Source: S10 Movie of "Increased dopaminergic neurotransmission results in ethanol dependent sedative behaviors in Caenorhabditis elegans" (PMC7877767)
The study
The authors place adult worms on food-free agar plates with or without 400 mM ethanol, film their crawling, and test which dopamine receptors, neurons and neuropeptides affect movement. They score the number and amplitude of body bends separately for the anterior and posterior halves of the body.

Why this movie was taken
DVA is an interneuron connected to the motor circuit. It was destroyed with a two-photon laser in a wild-type worm at the L2 stage, and the animal was then grown to young adulthood. Here it is filmed after 120 min off food, without ethanol; mock-ablated worms were the comparison in the study but are not shown in this file. Single transmitted-light view of a worm on agar; no fluorescent marker is shown. The methods give recordings of 1 min at 10 frames/s, but many frames in this file are repeats, so exact frame timing is unsure. No clock or scale bar is seen in the frames supplied.

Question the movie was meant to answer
How does a wild-type worm lacking DVA move off food without ethanol, in the front and back halves of its body?

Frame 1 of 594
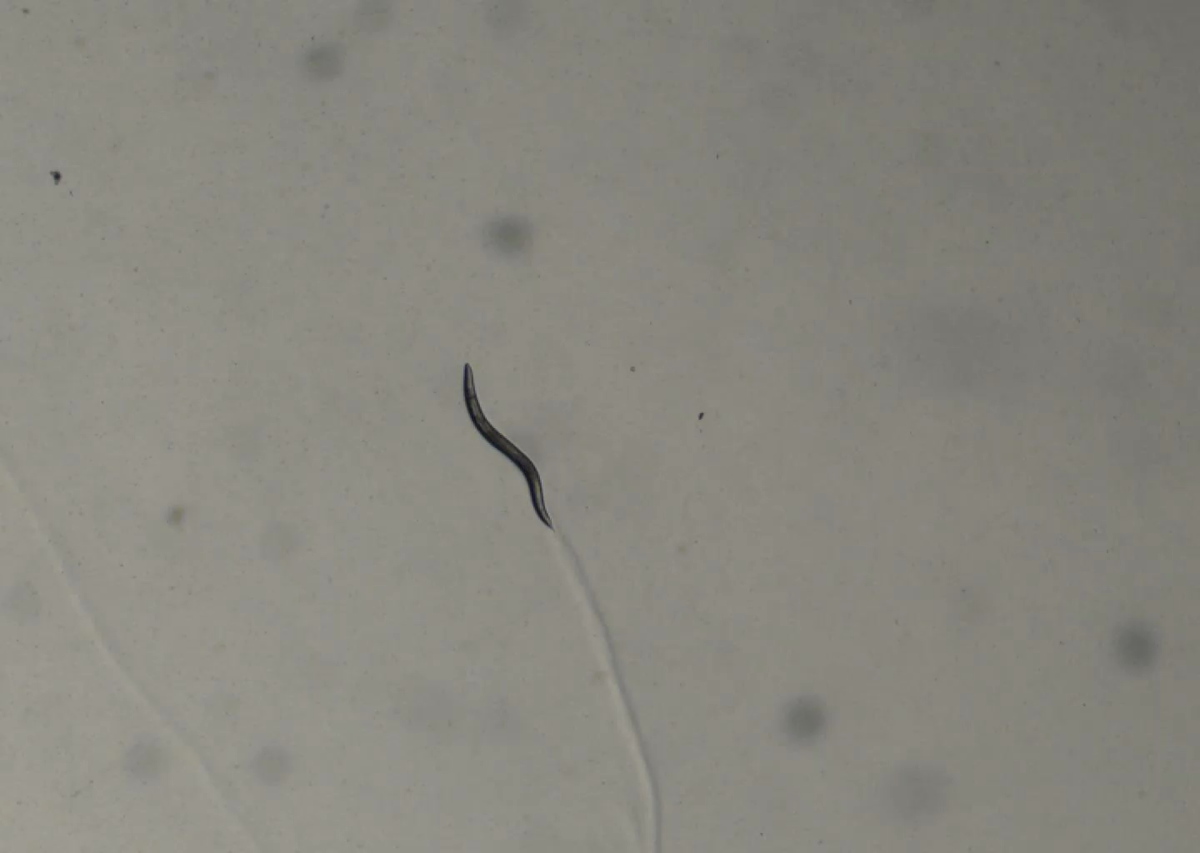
An adult worm crawls by passing alternating dorsal and ventral bends from head to tail. Cholinergic motor neurons contract body-wall muscle on one side while GABAergic neurons relax the opposite side, and stretch feedback helps each segment follow the one ahead. In other studies, DVA, a single neuron with its cell body in the tail and a process running along the ventral cord to the head, senses body stretch through the TRP-4 channel and releases the neuropeptide NLP-12, which boosts motor neuron output; dopamine can modulate this pathway. Here DVA was removed at L2, so the movie asks how well the adult's front and back halves bend without it, after two hours off food and without ethanol. The cut itself cannot be seen.

The worm is holding an ordered crawling posture: its body forms a shallow S, with opposite curves in the anterior and posterior halves and neither half limp or coiled. The groove pressed into the agar leads up to its pointed tail, so it has probably just come forward along that path, blunt head leading. The groove curves only gently, suggesting that recent bends were shallow. One still frame cannot show bend frequency or whether waves travel, and without the mock-ablated control, no shallowness can be assigned to DVA loss.

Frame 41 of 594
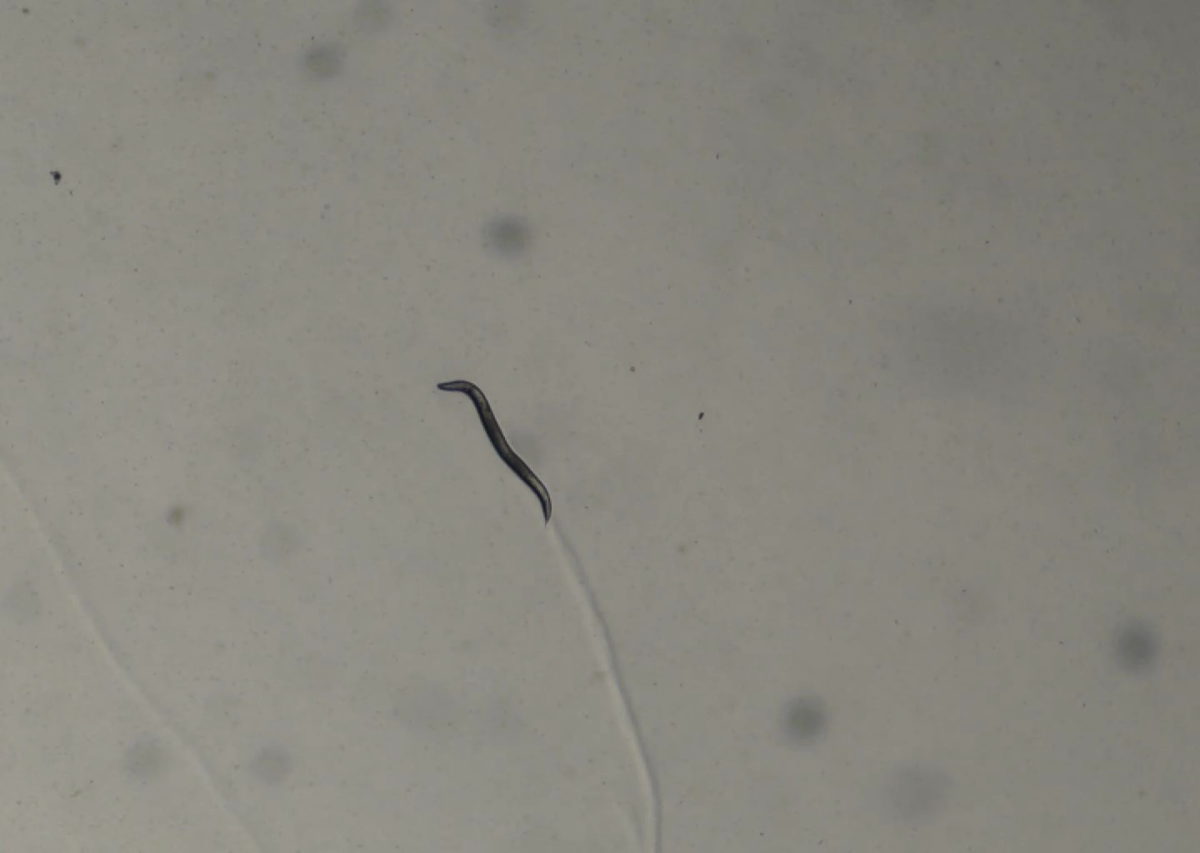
The worm is generating a new bend at the head while older bends travel toward its tail, the wave direction that drives forward crawling. Its head first tips slightly, then swings quickly to one side between about frames 21 and 28, and the sharp bend settles in the neck. Head and neck motor neurons, such as SMD and RMD in other work, probably drive this swing; it may be the next crawling bend or the start of a steering turn.

Meanwhile the former anterior curve moves into the midbody, and the posterior curve slides into the tail and tightens there. So waves still reach the back half without DVA, probably through motor neuron stretch feedback. Thrust is poor, however: the tail tip advances only a few percent of body length, and the bends shift backward over the agar instead of staying in one track, suggesting slip. The deep neck bend beside a shallow midbody cannot be blamed on DVA loss without the control.

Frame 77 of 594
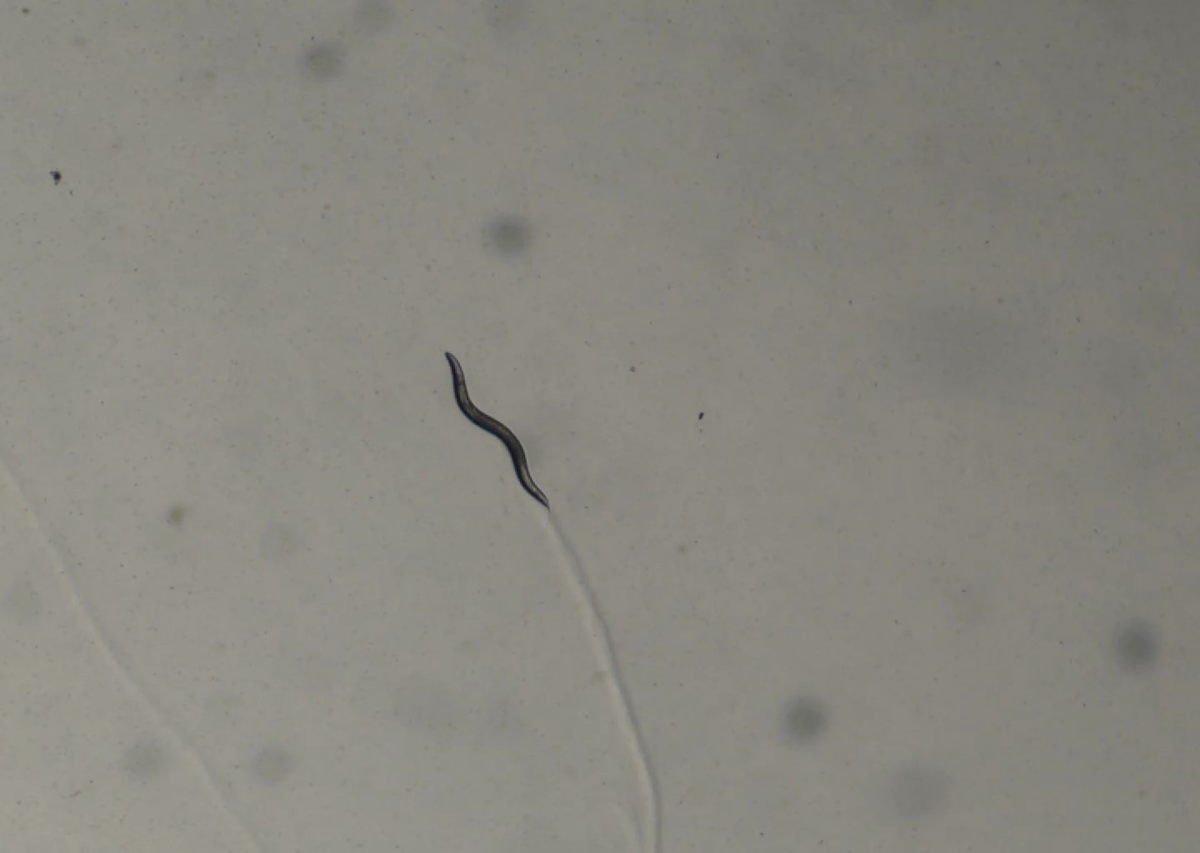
The worm completes the other half of its bending cycle, so the deep neck bend was mainly a crawling bend and not the start of a sustained steering turn. The head swings quickly to the opposite side up to about frame 59, nearly holds there, and is starting back by frame 77, as expected if head and neck motor neurons alternate between dorsal and ventral muscle.

The neck bend has travelled into the midbody, which now curves clearly instead of staying shallow. The bend ahead of it has moved into the posterior half as the old tail bend runs off the tip. Both halves therefore alternate in order without DVA, which makes DVA unnecessary for wave propagation itself here. The bend does look less sharp than it was in the neck, perhaps because the thicker midbody is stiffer or its motor drive is weaker.

Thrust remains inefficient: the tail advances only about a tenth of a body length while bends slide roughly a third of a body length backward over the agar, supporting slip.

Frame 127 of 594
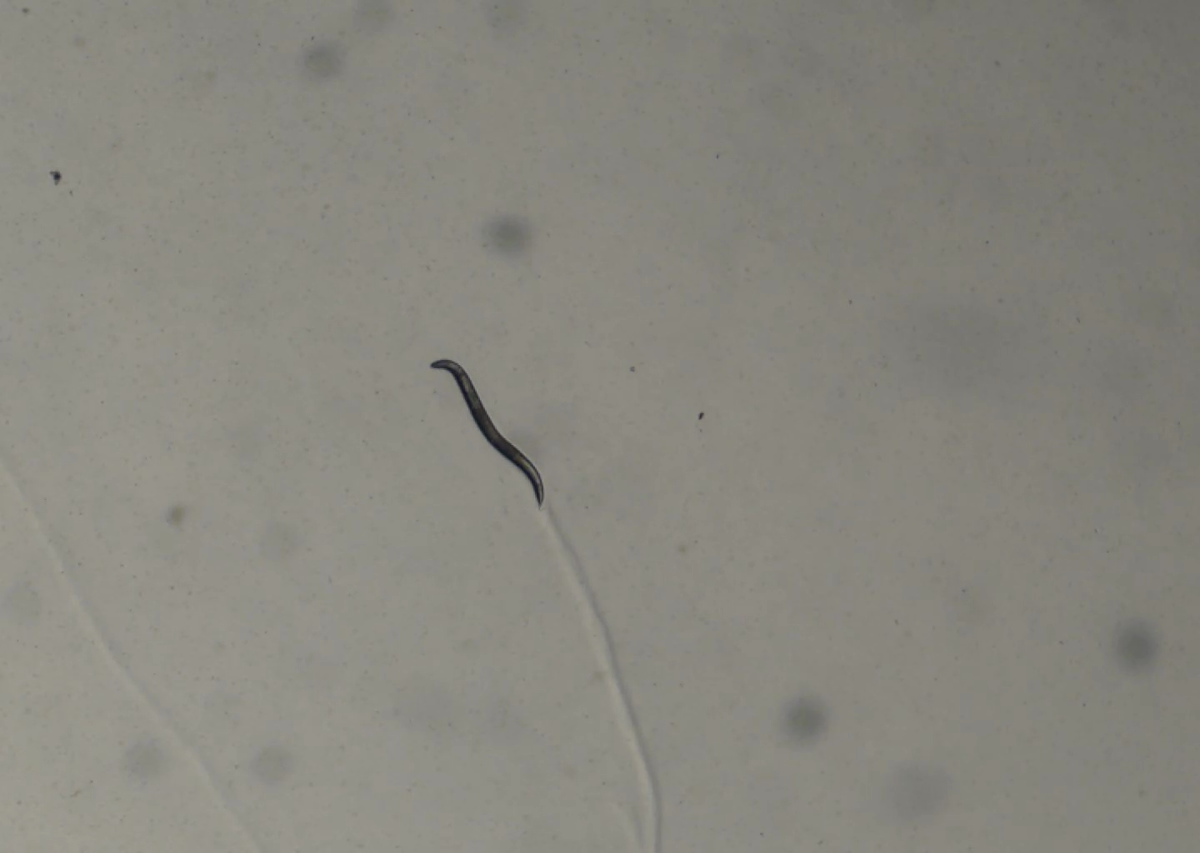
The worm makes a weak head swing that dies out and then a strong one, gaining almost no ground, so its motor rhythm continues without useful thrust. The head's return carries on into a slight turn that peaks near frame 82, stays in the head and fades by about frame 94. The head is nearly straight until about 106, the tip flicks the opposite way at 109–112, then swings hard back to the first side by 127, leaving a sharp head bend. The flick may be exploratory head movement layered on the crawling rhythm, probably driven by RMD or SMD neurons, and the earlier weak swing probably never recruited neck muscle.

The older bends still run tailward in order: the posterior bend moves into the tail, and the one ahead of it slides back toward the midbody, losing more than half its curvature. Motor coupling thus reaches the back half without DVA, but bend depth is not held along the body. A shallow midbody pushes weakly sideways on the agar, which probably adds to the slip: the tail tip swings sideways and advances only about 3% of body length. Weak posterior motor drive, body stiffness or poor grip could each explain this, and without the mock-ablated control none can be tied to DVA loss.

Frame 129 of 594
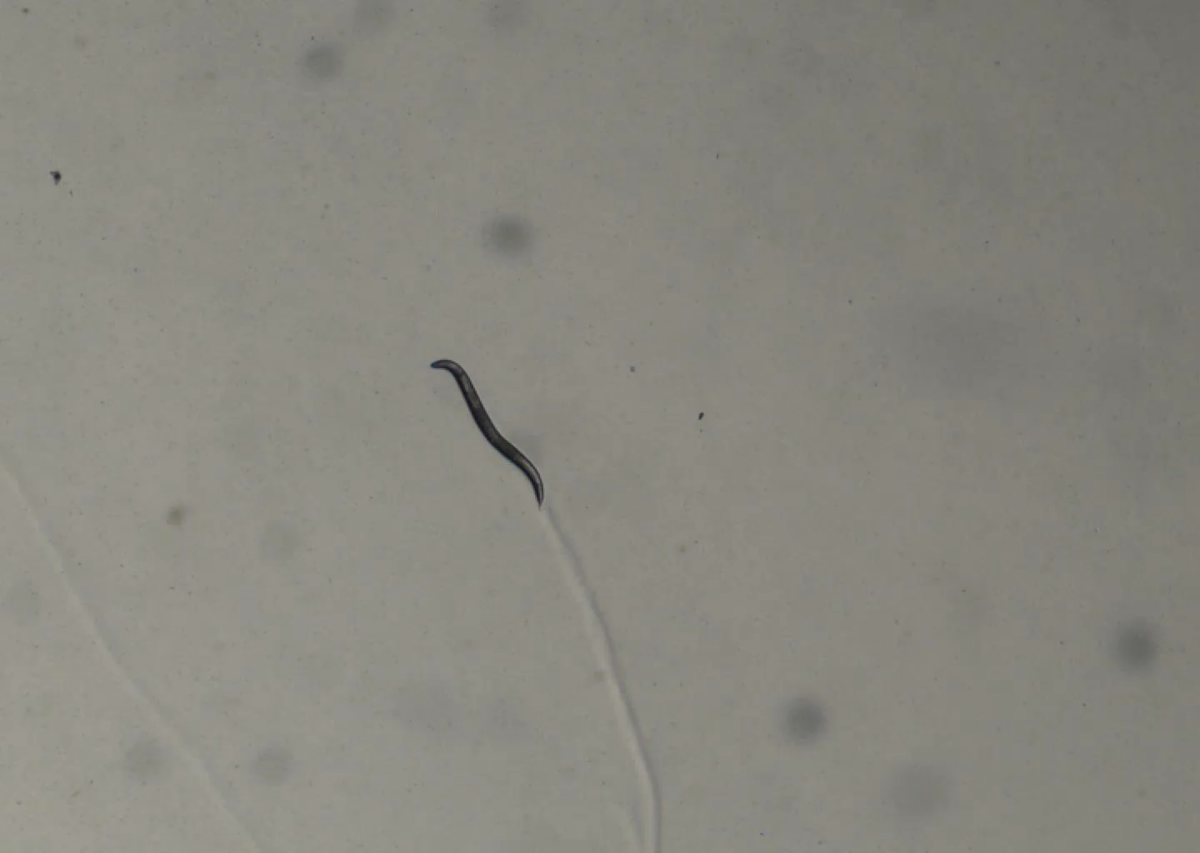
The worm shows no change over these frames because they hold the same recorded image: each image in this file is shown three times in a row. The sharp head bend, shallow midbody and curved tail therefore represent one moment of the head swing. This is not a motor pause or muscle holding a bend, and it adds nothing about bend frequency, wave travel or slip without DVA.

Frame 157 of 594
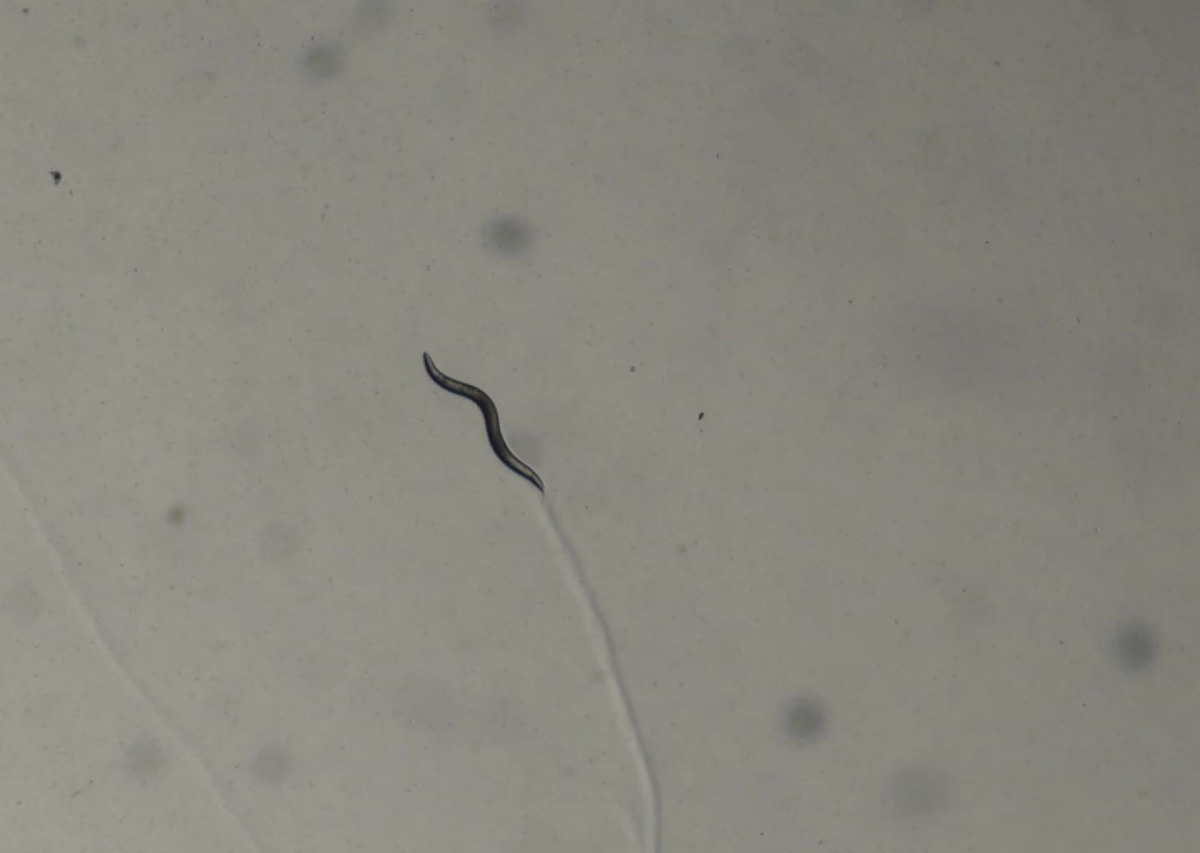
The worm passes the sharp head bend into its body with its depth largely kept, while the head starts the next opposite bend. The head only eases straight up to about frame 143, then its tip turns the other way by frame 148 and swings further by frame 157, as expected if head motor neurons switch drive to the opposite muscle side.

The former head bend now sits in the anterior midbody, the opposite bend behind it has shifted back and deepened in the posterior half, and the old tail bend is squeezed into the last part of the tail, still curved. Both halves therefore bend clearly without DVA, with four alternating bends along the body, so the flattening noted at frame 127 was not a fixed posterior deficit.

Progress is still small: the tail advances less than a tenth of a body length while the anterior bend slides back about a quarter over the agar. Slip despite deeper bends makes a shallow midbody a weaker explanation and poor grip a likelier one, though the control is needed to judge any DVA effect.

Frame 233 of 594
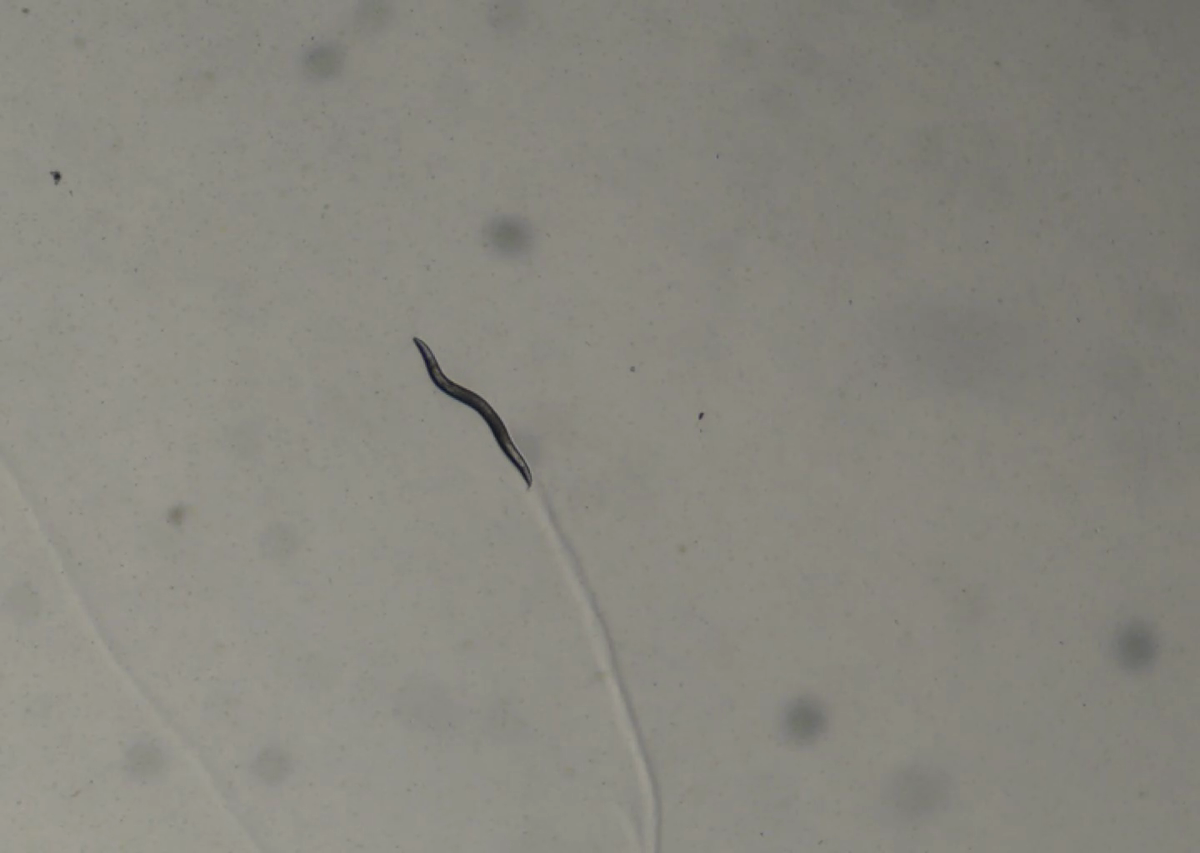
The worm completes about one more bending cycle, and the bends reaching its back half vary in depth from one half-cycle to the next. The head turns sharply to one side by frame 182 and is deepest near 184. It opens by about 190, leaving that bend in the neck, and by 195–196 the tip is beginning to turn the opposite way. That swing is full by 208 and then eases, with the tip slightly across to the first side by 233, as expected when head motor neurons alternate drive between opposing muscles.

The deep midbody bend travels into the tail by frame 208, weakening somewhat on the way and tightening again in the tail by 220. The bend following it flattens: at 195–208 the midbody is nearly straight between a bent head and a bent tail. The next head bend then reaches the midbody only moderately deep. Without DVA, waves still propagate, but posterior depth is inconsistent, perhaps because motor neuron output or stretch feedback varies, or because the starting head bends differ.

The tail again advances less than a tenth of a body length, while the deep bend slides back nearly half a body length as it runs from the anterior midbody to the tail tip. Progress stays poor with both deep and shallow bends, which favours weak grip without excluding low thrust; DVA's contribution still needs the control.

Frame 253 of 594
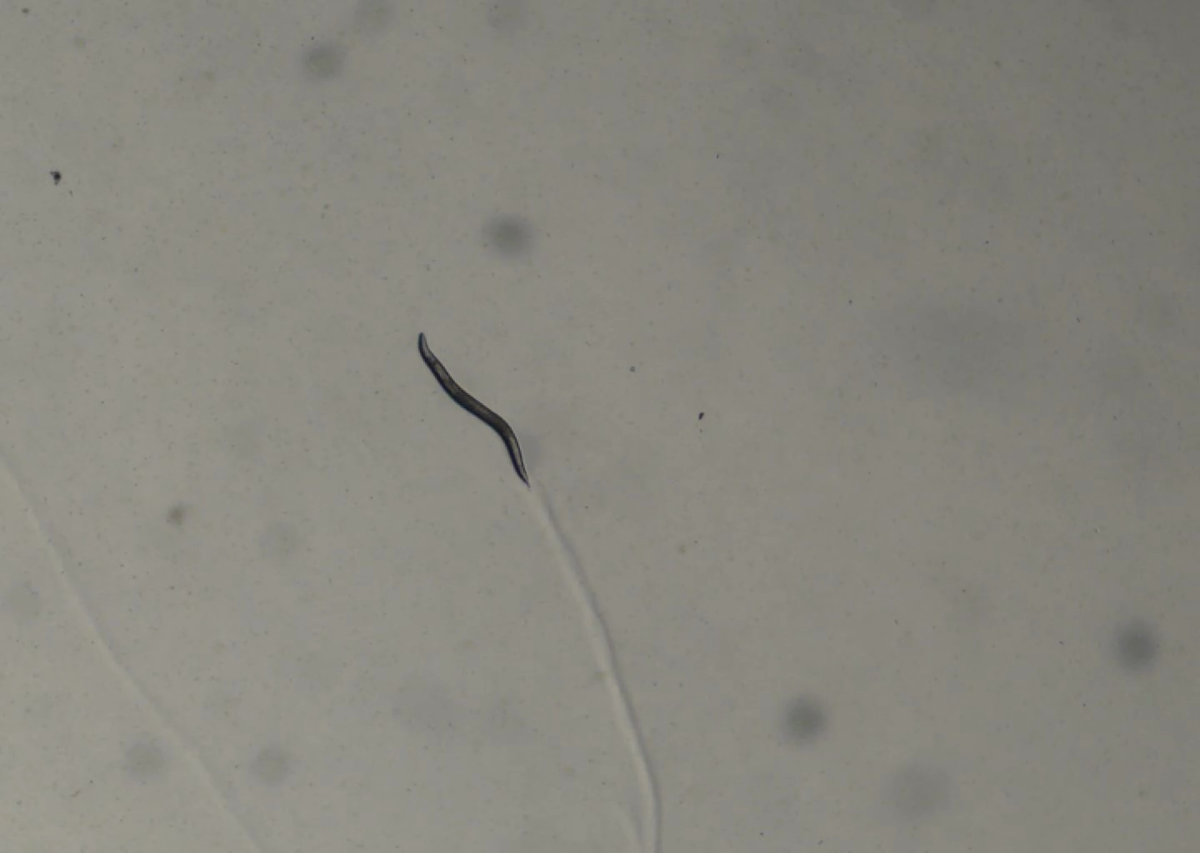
The worm makes a weak head swing that does not grow into a body bend, so its front and back halves briefly differ in their bending. The easing of the head at frame 233 continues as a small turn to that side through about frame 243. By frame 250 the head has swung quickly the other way, and by 253 it joins the fading neck bend in one long, shallow anterior curve. Head motor neurons probably reversed before the small bend recruited the neck. In other studies, B-type motor neurons sense bending in the segment ahead, so a weak head bend may give too little stretch signal to pass on.

The older midbody bend still moves into the posterior half with its depth kept or slightly sharpened, so without DVA the back half can bend more strongly than the front. This favours uneven starting head bends as one source of the variable posterior depth.

The tail gains almost no ground as that bend slides back over the agar, again suggesting slip.

